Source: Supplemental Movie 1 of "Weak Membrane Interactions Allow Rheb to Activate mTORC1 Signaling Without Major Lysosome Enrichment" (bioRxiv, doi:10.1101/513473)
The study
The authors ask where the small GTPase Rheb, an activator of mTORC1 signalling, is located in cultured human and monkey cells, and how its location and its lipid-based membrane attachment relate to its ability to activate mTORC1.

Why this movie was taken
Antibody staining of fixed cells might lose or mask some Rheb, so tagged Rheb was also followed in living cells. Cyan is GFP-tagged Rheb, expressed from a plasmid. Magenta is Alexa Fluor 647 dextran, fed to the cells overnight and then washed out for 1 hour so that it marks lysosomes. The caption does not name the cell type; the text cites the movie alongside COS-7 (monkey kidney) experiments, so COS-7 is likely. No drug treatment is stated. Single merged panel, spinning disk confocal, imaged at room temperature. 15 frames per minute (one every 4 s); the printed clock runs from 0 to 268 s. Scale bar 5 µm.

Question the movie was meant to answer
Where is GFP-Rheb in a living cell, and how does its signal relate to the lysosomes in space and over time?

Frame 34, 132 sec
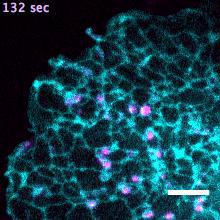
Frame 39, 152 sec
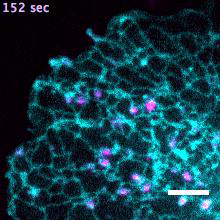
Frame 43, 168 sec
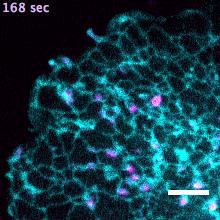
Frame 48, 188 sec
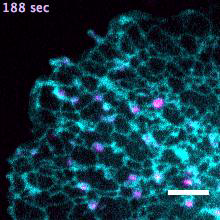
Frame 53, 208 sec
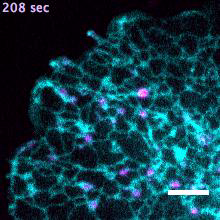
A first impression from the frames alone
Rheb signal travels with some running lysosomes into membrane-poor places. Seen: in two outward runs (about 116-124 s and 200-208 s) GFP-Rheb over the dextran body stays above its surroundings and appears at stopping sites that were Rheb-poor one frame earlier. In the second, a nearly closed Rheb ring around dextran disappears with the body, leaving a side strand. The notes measured the same tendency across the movie, while dextran fades and the extra Rheb signal does not. Inference: either ER stays attached and is towed, or a weakly held farnesylated pool sits on the lysosome. Either would bring Rheb near mTORC1 without a stable coat. Autofluorescence remains possible, and identity through each 4 s step is probable rather than proven.

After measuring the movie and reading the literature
Rheb-channel signal travels with moving lysosomes
In the one cell filmed, green signal meant to show the growth-signal protein Rheb rose where a lysosome landed in 137 of 152 jumps and fell where it left in 125, but whether it sits on the lysosome, on attached membrane tubules, or is partly the lysosome's own glow is untested.

What carries this signal could not be tested: the paper shows no untransfected cell, and this movie has no ER marker. What can be tested is whether the signal moves with lysosomes. In the one cell filmed, it does.

Rheb switches on mTORC1 at lysosomes, yet the source paper calls Rheb undetectable there and describes lysosomes as neighbours of Rheb-positive ER. I followed dextran-filled lysosomes through the movie. In 152 steps of 5-14 pixels (about 0.6-1.7 µm in 4 s), green signal rose at the landing site in 137 and fell at the departure site in 125. Both changes were large in 79, so a clean exchange is seen in about half. Where no other lysosome could be confused with the mover, the counts were 57 and 49 of 61. Places left empty showed no rise, and lysosomes that barely moved showed no change. Both runs named by the first reader behave as described, although their longest jumps are linked by eye.

Image artefacts do not explain it. Dextran fades by 29% while the green excess holds, and the two are uncorrelated. Colour compression can add up to 20 false levels at a spot's centre, but dim lysosomes still gain 43 and the rim gains 27.

The mechanism is open. A hollow ring at frame 51 suggested membrane, but across the movie only 120 of 1,270 bodies look hollow and 795 are brightest at the centre. Most are too small to resolve, so this neither proves nor excludes glowing contents; I put autofluorescence at 18%. No new ER strand was detected behind runners, yet their routes were already bright, so attached ER remains about as likely as Rheb on the lysosome itself. The amount before a run does not predict the amount after it, which argues against a stable coat.

The paper pulls both ways. Figure 2D shows GFP-Rheb rings at two LAMP1 rings, in tension with 'non-overlapping', and ER-anchored Rheb mostly lies beside LAMP1 spots. Endogenous Rheb in fixed cells shows no lysosome correlation, and Rheb fractionates as cytosolic.

The nearest opened papers propose transient Rheb visits and find ER beside moving endolysosomes. What is new is the count in this cell: a new case of a known kind. An ER marker on running lysosomes, with untransfected and farnesylation-dead controls, would decide the carrier.

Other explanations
1. Attached ER (about 38%). For: paper reports ER-lysosome contact; runs follow already bright paths (+20±6; best path 149 before and 152 after); side strand in run 2. Against: no new strand behind runners, but ER already on the route makes that test weak; Fig. 2D rings match LAMP1.

2. Autofluorescent lysosome contents (about 18%). For: no untransfected control; green is centre-peaked in 795/1,270 bodies and hollow in 120; on the largest body it is flat (+4.5) and hollow in 17/57 frames; excess is steady over time. Against: hollow ring at frame 51; small bodies look filled anyway and compression adds 4-20 levels at the centre; a LAMP1 spot with little GFP. Not ruled out.

3. Dextran crosstalk (about 3%). Against: r=-0.09; excess steady while dextran falls 29%.

4. Colour compression as main cause (about 2%). False green reaches 20 levels at the centre and 8-9 or less just outside the core. The rise is +43±6 for dim bodies and +27±2 in the 2.5-4.5 px rim.

5. Chance ER overlap or mislinking (about 2%). Against: mirror null; 57/61 and 49/61 in unambiguous steps.

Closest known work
Nearest opened: PMC7255682, review tied to this study. Same: transient farnesyl-dependent Rheb visits to lysosomes at low steady-state level. Differs: no live co-movement described in the passages read.

PMC8316374 (opened): motile LAMP1 bodies without SNX19 associate with ER tubules about 80% of the time. Same: ER stays near moving endolysosomes, which supports the ER rival. Differs: no Rheb.

Left as new: the counted rise and fall of GFP-Rheb-channel signal with lysosome steps in one cell.

Not opened, abstract openings only: PMC9260180 (PDEδ and Rheb) and PMC8302662 (ER contacts and axonal lysosomes). Published ER hitchhiking on lysosomes is recalled but untested; PMC7744115 was unavailable.

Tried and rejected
- Crosstalk: rejected by regression and fading.
- Colour compression: simulated, up to 20 levels at centre; effect survives in dim bodies and in the rim.
- Mislinking: effect survives in 61 unambiguous steps.
- Chance overlap: rejected by time, position and mirror nulls.
- Saturation 0.7-4.4% of core pixels; even frame differences, no splice.
- Towed strand: straight +8±6 (28/52 up by frac 0.54), best path +3±5; neither detects one nor excludes ER already there. The mirror path fell by 26±4, but losing the body's halo explains that, so it is not used.
- Hollow-ring argument for membrane: came out against generality (120 hollow, 795 centre-peaked of 1,270); withdrawn as general evidence.
- Stable coat: not supported, r=0.07.
- Green offset along motion (-0.26, -0.05 px): confounded by possible sequential capture.
- Track differences (ICC 0.41): confounded by surroundings.

